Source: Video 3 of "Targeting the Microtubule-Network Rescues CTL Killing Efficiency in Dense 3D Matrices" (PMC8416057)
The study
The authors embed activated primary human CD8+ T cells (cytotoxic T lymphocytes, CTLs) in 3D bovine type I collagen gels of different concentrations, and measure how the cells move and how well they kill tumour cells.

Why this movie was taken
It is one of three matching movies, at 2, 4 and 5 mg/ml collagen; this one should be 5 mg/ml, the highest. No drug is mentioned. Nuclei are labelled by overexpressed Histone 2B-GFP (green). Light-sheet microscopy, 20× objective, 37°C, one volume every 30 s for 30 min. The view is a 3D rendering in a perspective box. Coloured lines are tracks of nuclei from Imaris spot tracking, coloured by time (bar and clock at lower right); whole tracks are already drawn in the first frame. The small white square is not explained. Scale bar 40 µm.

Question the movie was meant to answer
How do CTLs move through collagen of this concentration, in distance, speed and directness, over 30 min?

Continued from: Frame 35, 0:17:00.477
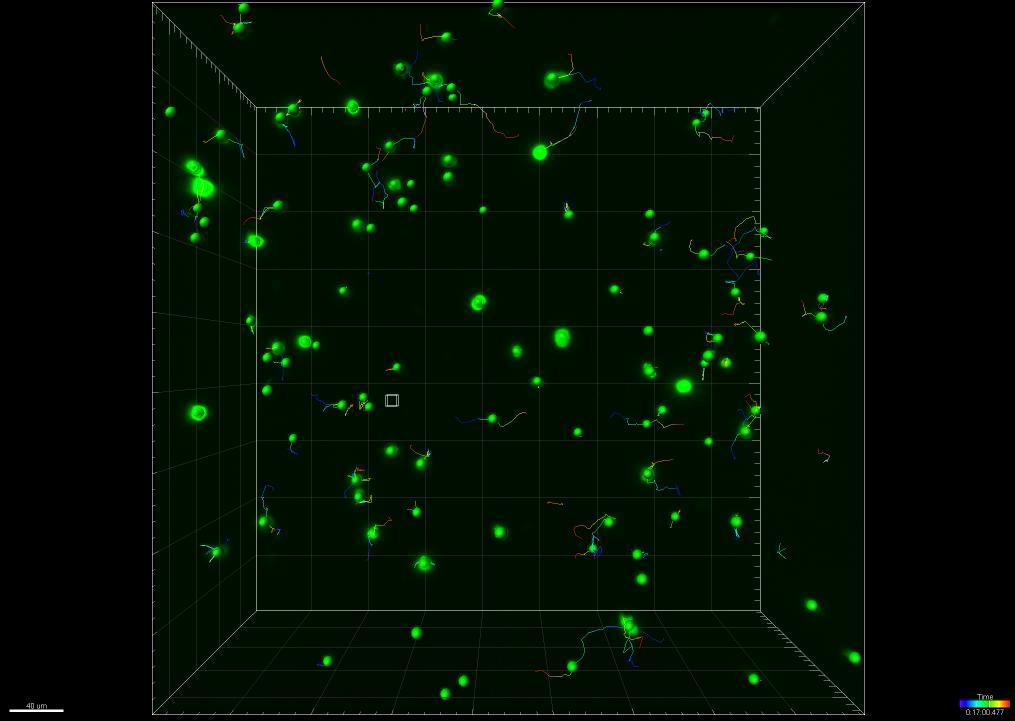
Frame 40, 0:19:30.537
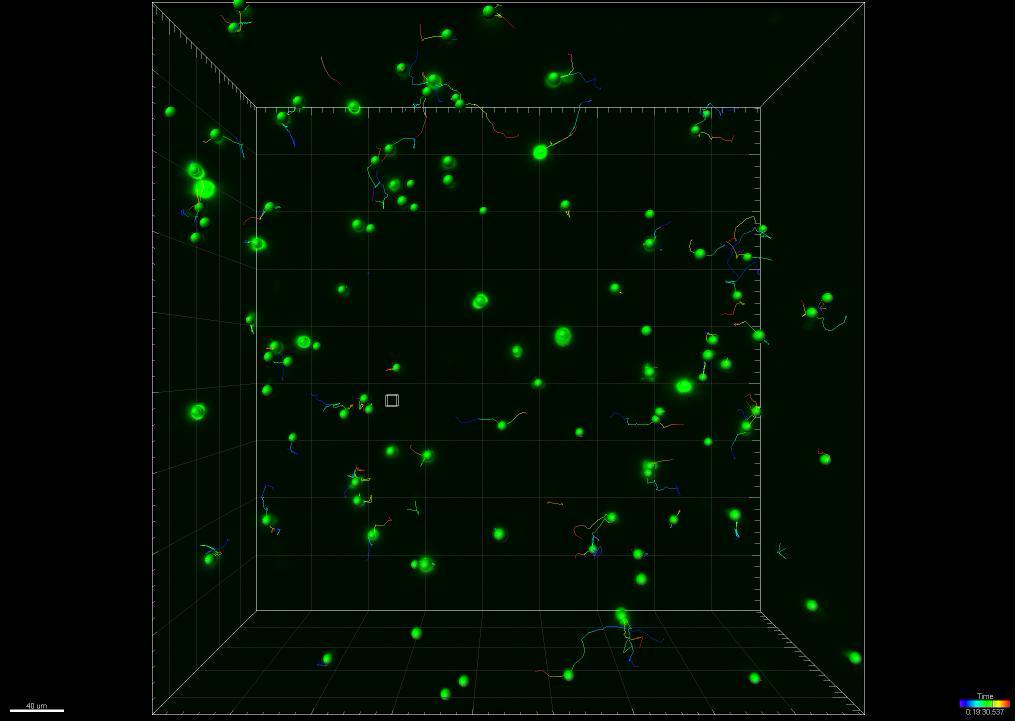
The CTLs still move in isolated short steps, and the long-paused mid-gel cell restarts again. It holds until 18:00, gains most of roughly 8 µm along its track by 18:30, then nearly stops. The cell to its right takes a similar step between 17:30 and 18:00 before stopping beside a neighbour, although contact cannot be judged in projection. Such unsynchronised steps fit local pore barriers or independent polarity cycles.

The left-wall cell turns back as its track predicted, retracing about 7 µm around 19:00. Reversal shows it can repolarise and leave a path, perhaps when the way ahead is too tight. The large bright nucleus in the upper gel stays compact and arrested, while the floor cell creeps only about 6 µm.

In the lower middle, a small nucleus emerges beside a larger, diffuse one by 18:00, more likely separation of overlapping cells than division or squeezing. A nucleus nearby flickers, and another appears at far right, probably at the depth limit. Most cells remain in place.

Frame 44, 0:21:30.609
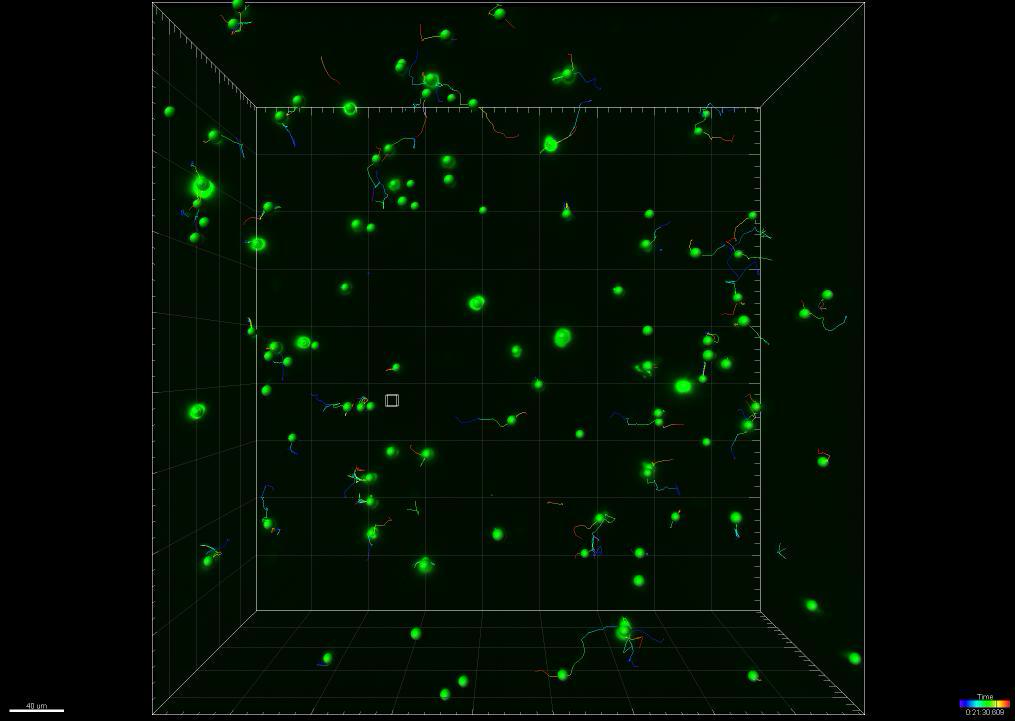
The motile CTLs keep pairing short runs with reversals, and the large bright nucleus in the upper gel now backs out of its long arrest. It holds until 20:00, stretches by 20:30, then retraces roughly 10 µm along its track. Retreat suggests the way ahead was too tight, but shows the cell can still repolarise; spontaneous polarity loss would look the same.

The mid-gel cell waits 30 s, gains about 7 µm by 21:00, then stops again. Near the right wall, one cell runs about 15 µm, mostly in the first minute, then halts. A neighbour's nuclear signal looks doubled at 20:30 and single farther on, consistent with squeezing or overlap. By the left wall, a large haloed nucleus that had held still moves about 11 µm and comes to overlap a brighter one, so such large nuclei can belong to motile cells.

At lower left, two neighbouring cells shift about 10 µm in the same direction after 20:00, while nearby nuclei hold still. Locally aligned fibres, or a strand pulled by the cells, could explain this, as could chance. Most other cells remain arrested.

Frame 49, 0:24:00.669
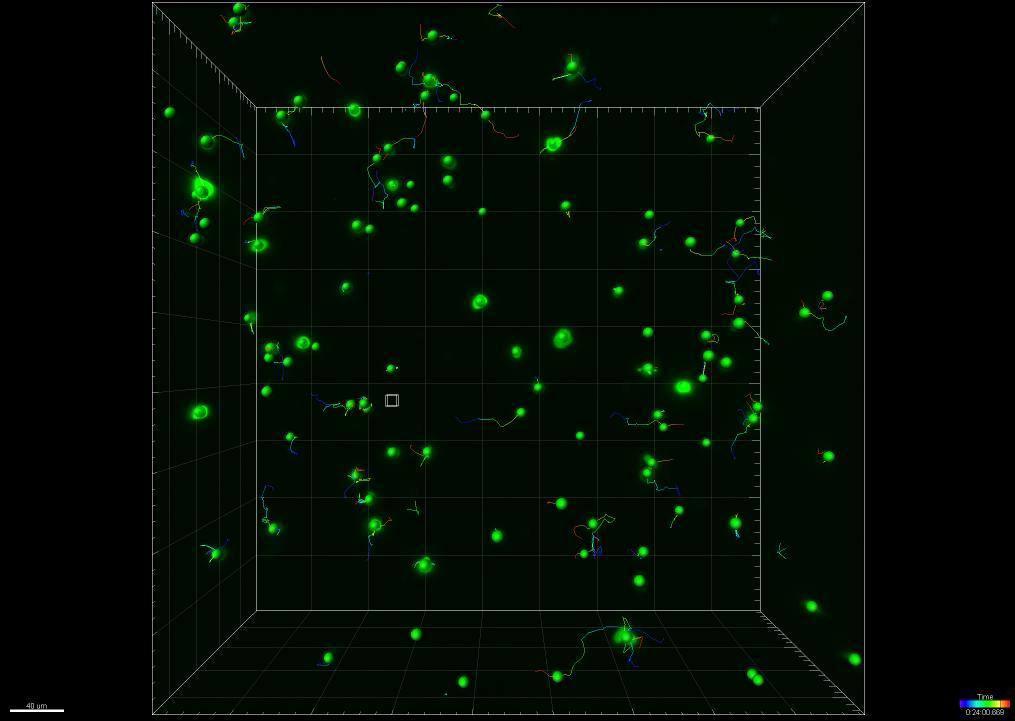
Several motile CTLs now crawl slowly and fairly evenly instead of jumping, while others merely step back. The mid-gel cell gains about 9 µm along its track without a clear stall, near 4 µm/min in projection, and a right-edge cell covers a similar distance in the same way. Slow travel is therefore not only pauses between bursts. Continuous squeezing through similar-sized gaps, or weaker actomyosin drive, could each produce it.

A left-wall cell moves about 10 µm back up its short track, completing a second out-and-back trip that leaves almost no net travel. At lower left, one of the two cells that had shifted together returns about 10 µm while the other stays out. Such cells are motile and can repolarise, yet search only one spot.

In the upper right, a nucleus advances mainly before 22:30, then slows, while one near the top gains about 13 µm, mostly after 22:30. The large bright nucleus stays uneven with almost no travel, so deformation alone does not ensure passage. The floor cell creeps only a few micrometres.

At the right of the floor, a second nucleus appears beside another by 22:00. With no visible mitotic figure, entry into view or separation of overlapping cells is likelier than division. Most cells stay put.

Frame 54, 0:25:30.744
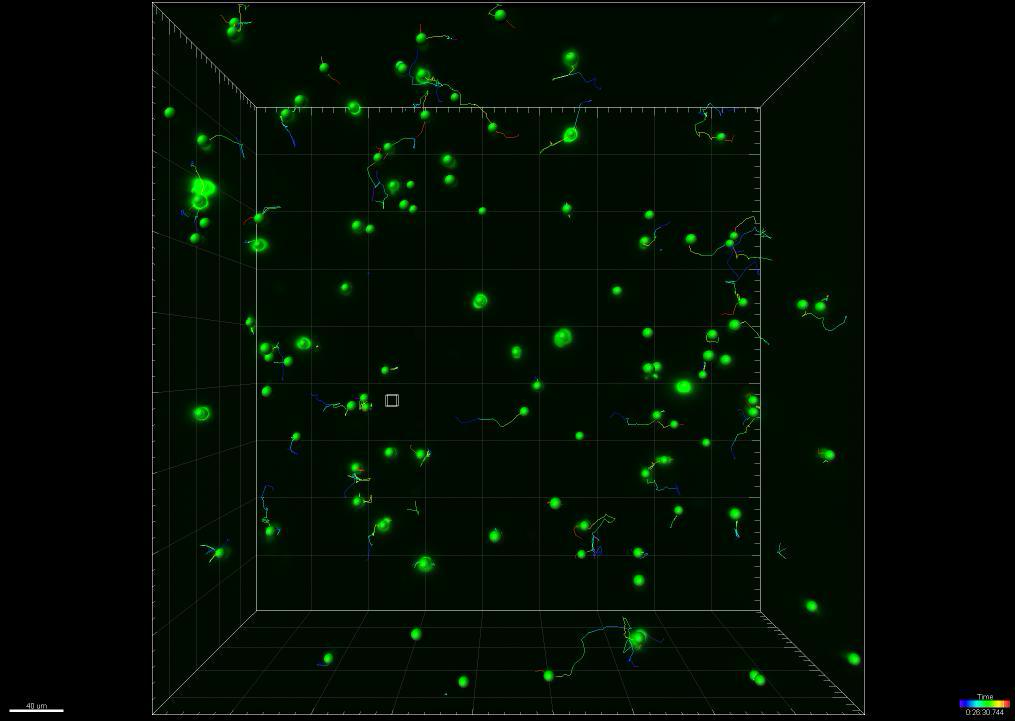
The CTLs keep mixing steady crawling with short steps, and the large bright nucleus in the upper gel now turns its retreat into a longer run. It retraces about 14 µm by 26:30 on the displayed clock, slightly stretched at 24:30 and slower in the last minute. It therefore resumes moving back along its own path rather than onward, perhaps because that path is already opened, though a chance polarity switch would look alike.

The mid-gel cell nearly stops again, and the floor cell creeps about 6 µm. At lower left, the second of the two cells that had shifted together steps back about 9 µm, mostly between 25:00 and 25:30. It returns minutes after its partner, which weakens the idea of one pulled strand. Lower right, a nucleus shifts mainly after 25:30 and ends drawn out along its track, as expected when entering a gap.

By the right wall, one nucleus appears doubled at 25:00, then single about 10 µm away; squeezing, or one nucleus leaving as another enters, could explain this. Left of there, an arrested nucleus gains a second rounded body at 24:30, with bright pieces much smaller than a nucleus beneath the pair. Overlap or entry could explain the second body, but the small pieces suggest nuclear fragmentation in a damaged cell. Division is less likely, since no mitotic figure is visible. Most cells stay arrested.

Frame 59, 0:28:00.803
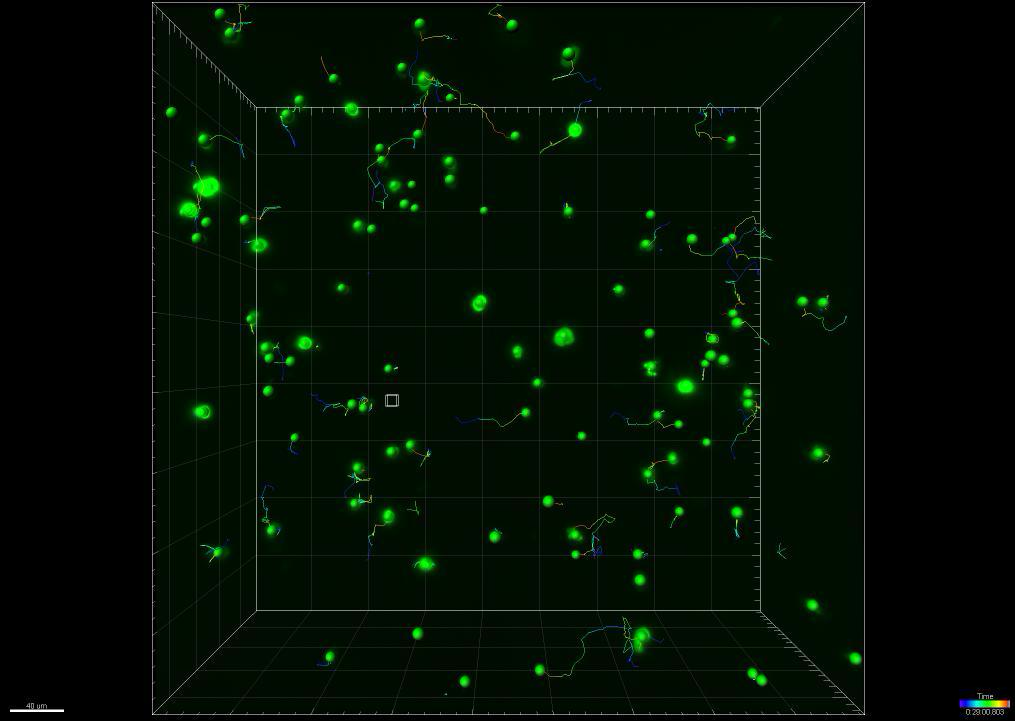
The motile CTLs still squeeze through the gel on separate schedules, and the lower-right nucleus that had been drawn out now completes its passage. It is still lobed at 27:00 on the displayed clock and rounder by 27:30, ending about 6 µm farther along its track, as expected of nuclear recoil after a narrow gap.

Near the top, two cells cover roughly 15 µm each in different directions, mostly after 27:30, arguing against drift. A lower-left cell instead makes most of an 11 µm move in the first minute. The floor cell creeps about 8 µm, while the mid-gel cell stays arrested. The large bright nucleus compacts and gains only about 4 µm, so even its apparently easier return path brings no sustained run.

By the left wall, the large haloed nucleus that had moved onto its brighter neighbour emerges on the far side, probably having crawled past at another depth. Toward the right, the pair of rounded bodies breaks up from about 27:30 into an irregular cluster of lobes and small pieces that does not travel. This fits nuclear fragmentation in a dying cell better than renewed overlap of two intact nuclei, though without a death marker it is not proven. Most other cells hold still.

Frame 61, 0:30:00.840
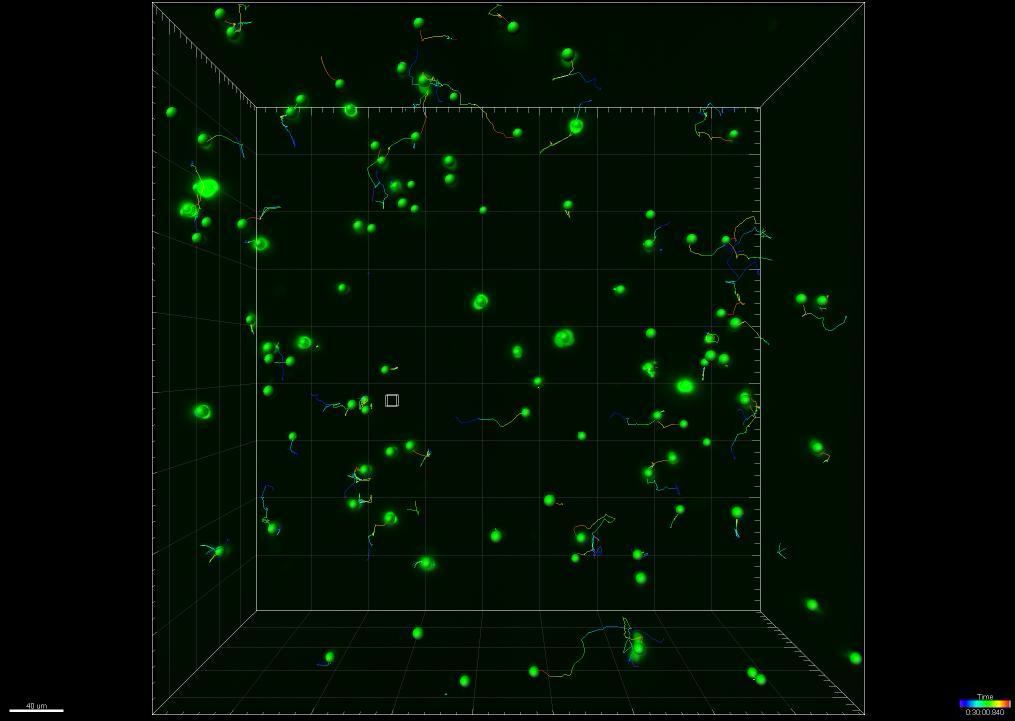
The CTLs end the half hour as they spent it, a motile minority edging through the gel while most nuclei stay put. In this last minute on the displayed clock, a right-edge cell gains about 9 µm along its track in two nearly equal steps, while the floor cell creeps 4 to 5 µm and the mid-gel cell stays arrested. The floor cell's large neighbour barely moves for 30 s, then jumps about 8 µm. In the lower middle, a blurred nucleus becomes compact about 5 µm farther on, fitting recoil after squeezing or separation from an overlapping cell.

The irregular cluster of lobes and small pieces toward the right persists without moving, as fragmentation in a dying cell would, though overlap is not excluded. A right-edge nucleus vanishes, probably at the depth limit.

Over 30 min, the mid-gel cell's net displacement is roughly 50 µm in projection, under 2 µm/min, despite much faster bursts: pauses cost it much of its range, and reversals limited others. Pore size is a likely constraint, but this movie alone cannot show that.

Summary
Activated CD8+ T cells crawl through a collagen mesh, where unlabelled actomyosin must push the cell and its bulky nucleus through gaps between fibres; H2B-GFP shows only the nucleus. About half the nuclei end within 7 µm, roughly one nuclear diameter, of where they began. Some of these are not inert: a left-wall cell twice steps about 10 µm out and back. The movers alternate runs and pauses on separate schedules. The floor cell runs until about 4:00, pauses, covers about 19 µm by 8:00, runs again from 13:00 to 15:00 and otherwise creeps. The mid-gel cell stalls for minutes after 4:00 and restarts around 10:30, 18:00, 20:00 and 22:00. One bright nucleus in the upper gel stretches and rounds up at 9:00 to 9:30 and again from 13:00 to 16:00, stops until 20:00, then retraces about 30 µm. Such deformation fits passage through tight pores, although overlapping nuclei explain some cases. Differing directions argue against drift or one shared cue. Nuclei appearing or vanishing probably cross the imaged depth limit.

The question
The movie answers for distance and speed, within projection. Of 80 nuclei followed for at least 25 min, about a third move more than 15 µm net and only three exceed 50 µm. The floor cell is exceptional at roughly 80 to 100 µm, about 3 µm/min; the mid-gel cell nets about 50 µm, under 2 µm/min. Bursts reach about 15 µm/min. Directness varies: the mid-gel cell travels nearly straight, but the upper bright nucleus reaches 47 µm and ends only about 17 µm from its start. In the matching movies the same measurement finds more travel: the median shift in 5 min is about 2 µm here, 4 µm at 2 mg/ml and 6 µm at 4 mg/ml, and 13% of nuclei move over 10 µm here against 31% and 37%. Movement is thus lowest in this gel, but does not fall steadily with concentration. With one movie each, and perspective scale uncertain by about 20%, this cannot show that collagen concentration is the cause.

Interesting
First, a single upper nucleus repeatedly stalls, stretches and recoils, suggesting nuclear passage limits speed. I am fairly sure of the deformation, less of its cause. The companion movie at 5 mg/ml with labelled actin shows one nucleus pinched into hourglass shapes inside an intact cell, which supports squeezing. In tumour cells, recoil after pores gives speed bursts, dampened by lamin A/C depletion (PMC6627020). Image fibres and membrane together, and soften T cell nuclei.

Second, reversals waste search. The upper nucleus retraces its path, and other cells shuttle about 10 µm back and forth on one short track. They may reuse channels they opened, or meet barriers at both ends, or simply reverse polarity. The retracing is clear, the channel a guess. Fibre imaging, a polarity reporter and testing whether later cells prefer used paths would help.

Third, an arrested nucleus toward the right gains small bright pieces and breaks into an irregular cluster after 27:30, probably a dying cell; confidence is moderate. Large haloed nuclei need not be dying: one by the left wall crawls about 30 µm past its neighbour after 20:00. A live-dead dye or caspase reporter would show how much of the arrested half is damaged rather than confined.

